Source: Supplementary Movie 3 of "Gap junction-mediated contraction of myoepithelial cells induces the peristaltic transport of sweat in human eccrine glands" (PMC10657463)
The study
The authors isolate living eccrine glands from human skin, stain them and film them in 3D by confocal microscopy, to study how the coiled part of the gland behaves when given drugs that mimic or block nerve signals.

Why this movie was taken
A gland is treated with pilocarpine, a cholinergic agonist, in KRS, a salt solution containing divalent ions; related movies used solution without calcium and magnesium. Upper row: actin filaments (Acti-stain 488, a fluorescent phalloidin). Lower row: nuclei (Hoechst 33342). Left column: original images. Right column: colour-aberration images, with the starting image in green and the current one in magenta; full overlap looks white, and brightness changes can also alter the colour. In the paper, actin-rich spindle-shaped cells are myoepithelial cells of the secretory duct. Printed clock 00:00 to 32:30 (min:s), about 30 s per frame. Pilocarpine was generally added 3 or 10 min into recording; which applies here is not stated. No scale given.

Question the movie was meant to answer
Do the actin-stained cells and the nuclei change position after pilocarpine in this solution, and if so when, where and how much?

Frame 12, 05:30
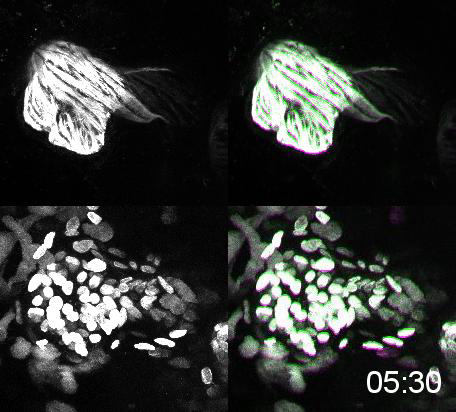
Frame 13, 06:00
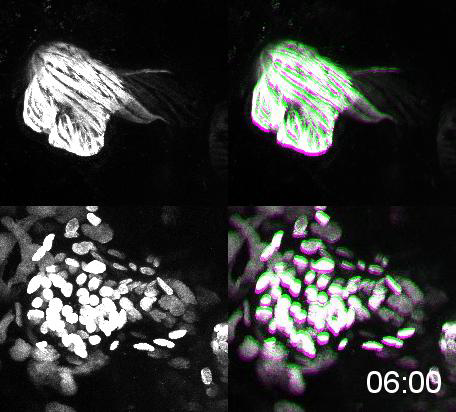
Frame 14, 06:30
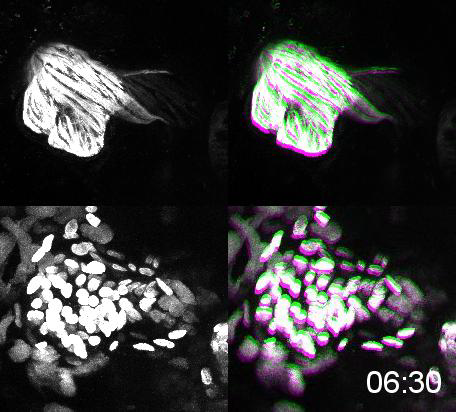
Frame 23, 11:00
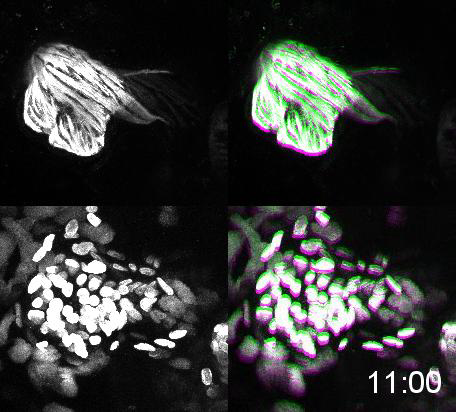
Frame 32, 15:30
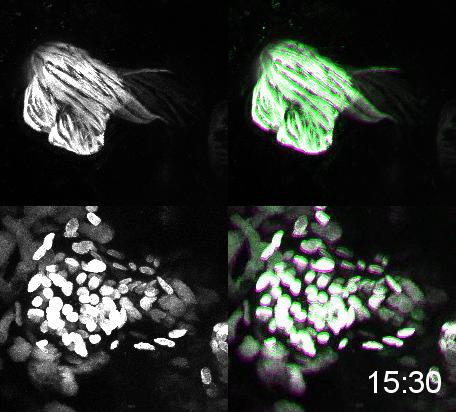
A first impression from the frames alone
One abrupt, uneven swing of the coil, undone over about 16 min, without the visible sheath shortening. Seen: between 05:00 and 06:30 the sheath and gland nuclei shift about a quarter of a nuclear length toward the outer edge of the fold. Nuclei near the far end of the coil and in distant stroma lag, so the move is not a uniform stage shift. The offset closes slowly, by about 23:00. Spindle length stays within about 0.3% and nuclei keep their neighbours, so this stretch looks like a passive passenger. Inference: an unseen or deeper stretch of coil pulls and then relaxes, a secreting tubule swells or gains pressure and straightens its loops, or the tissue tilts after a disturbance. The timing suits pilocarpine added at 3 min and rules out a drug effect if it was added at 10 min.

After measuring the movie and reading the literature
Sweat gland swings unevenly; cause not settled
In one pilocarpine-treated gland, the gland and tissue beside it shift abruptly by 1 to 3 pixels, more on the left than the right; the uneven part fades over about 18 minutes, but the field does not simply return to its start, and neither drug action nor slipping of the mount has been shown to be the cause.

The missing tests come first. This movie has no stated addition time, no z information and no vehicle run on the same gland, so cause cannot be settled, and no calls remain.

What is seen is one event in one movie. Between 05:00 and 06:30, sheath and nuclei shift abruptly, far above noise. Patches on the left move 3.3 px and those at far right 1.2 px. Lag follows position, not tissue: left stroma moves with the gland, and nearby debris moves somewhat less. Rotation of about half a degree explains part of the field; rigid motion leaves residuals well above noise.

The return is less clean than first described. The rotation fades to zero at about 25:30, but at 23:00 both channels still sit over 1 px from baseline, and the far right never comes back. Three steps, 7 min apart, carry the field back. They are similar over most of the field but weaker at far right, so they may be drift, specimen motion or both.

The sheath shows no clear shortening: strain stays within about 0.4%, and injected shortenings of 0.5% or more were recovered. A 0.32% dip during the jump is real against baseline but may be scan distortion. Shortening along z is untested.

Repeats are mixed. Of two other pilocarpine movies measured, Movie 2 shows a delayed uneven shift that returns, then its offset climbs again; Movie 6 deforms without returning, with a clock I could not reconcile with Fig. 5. Of two controls, atropine shows no abrupt jump, but PBS makes an abrupt, nearly uniform one without drug. Nicotine was opened and not measured.

I put passive transmission of drug-evoked motion at about 45% and slip or tilt of the mount at about 42%. Timing favours the first only if addition was at 3 min. Swelling is unlikely: fitted area barely changes at frame 14 and then falls.

The nearest paper is the source. It reports this movie's dislodgement, and non-shortening stretches beside shortening ones under another stain; reviewers raised passive movement and slippage. What remains is a measured caution for this movie: displacement from the first frame includes field-wide motion, so it cannot by itself be read as contraction. An addition log and the raw stacks would separate the two leading accounts.

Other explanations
1. Slip, twist or tilt of the preparation in its mount: about 42%, barely separable from the leader. For: gland, debris and left stroma move together; about 0.5 degree of rotation; the PBS control jumps abruptly by 1.57, 1.01 px, nearly uniformly (pixel size differs, so sizes cannot be compared). A reviewer judged an earlier, since replaced movie to look slipped. Against: rigid in-plane motion leaves residuals well above noise; rotation fades gradually.
2. Thermal or stage drift alone: about 5%. For: the three later steps run backwards predict one at frame 12. Against: those steps go the other way in dy and have much weaker gradients; before the jump dy rose about 0.9 px while dx fell, unlike later steps.
3. Swelling or pressure straightening a loop: about 5%. For: needs no shortening; fitted area change was briefly +0.23% at frame 12. Against: +0.08% at frame 14, negative afterwards, to -0.8% late. No lumen marker.
4. Active shortening of the visible sheath: about 3%. For: the -0.32% dip at frame 13. Against: -0.03% at frame 16 while the shift persists. Shortening along z is untested.

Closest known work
Nearest, opened: PMC10657463 (the source). Same: this movie's dislodgement, transient motion over 20 min, spans unchanged in thick-striped regions beside shortening ones. Different: stain and regions in Fig. 6, and no motion field or drift for Movie 3. Left as new: only a description of one movie's uneven field, fading rotation and drift steps, with cause unsettled. PMC5479532 (opened): static 3D anatomy and a contraction scheme, no live motion. PMC6028591 (opened): oxytocin shrinks lacrimal acini, vehicle-controlled; another gland and agonist. PMC10022679 (search entry only, not opened): sample drift is common in 3D video microscopy. Sato's strain-gauge work is known only through the source.

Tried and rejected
Uniform stage shift: rejected by the left-right gradient. Colour or bleaching artefact: rejected by gain-tolerant tracking of raw panels in two channels. Pure in-plane rigid motion: incomplete. One instrument clock for all movies: not established; Movie 6 x troughs are 14-16 frames apart (about 7.5 min), Movie 1 about 7 min, Movie 7 slower and irregular. First field run gave no output and was redone. Actin panels of Movies 1 and 2 contain the fixed green reference and were not used. My first version called the later steps nearly uniform, called the PBS jump smaller, and rated the drug account 60%; the far-right values, unknown pixel sizes and control jump do not support these.

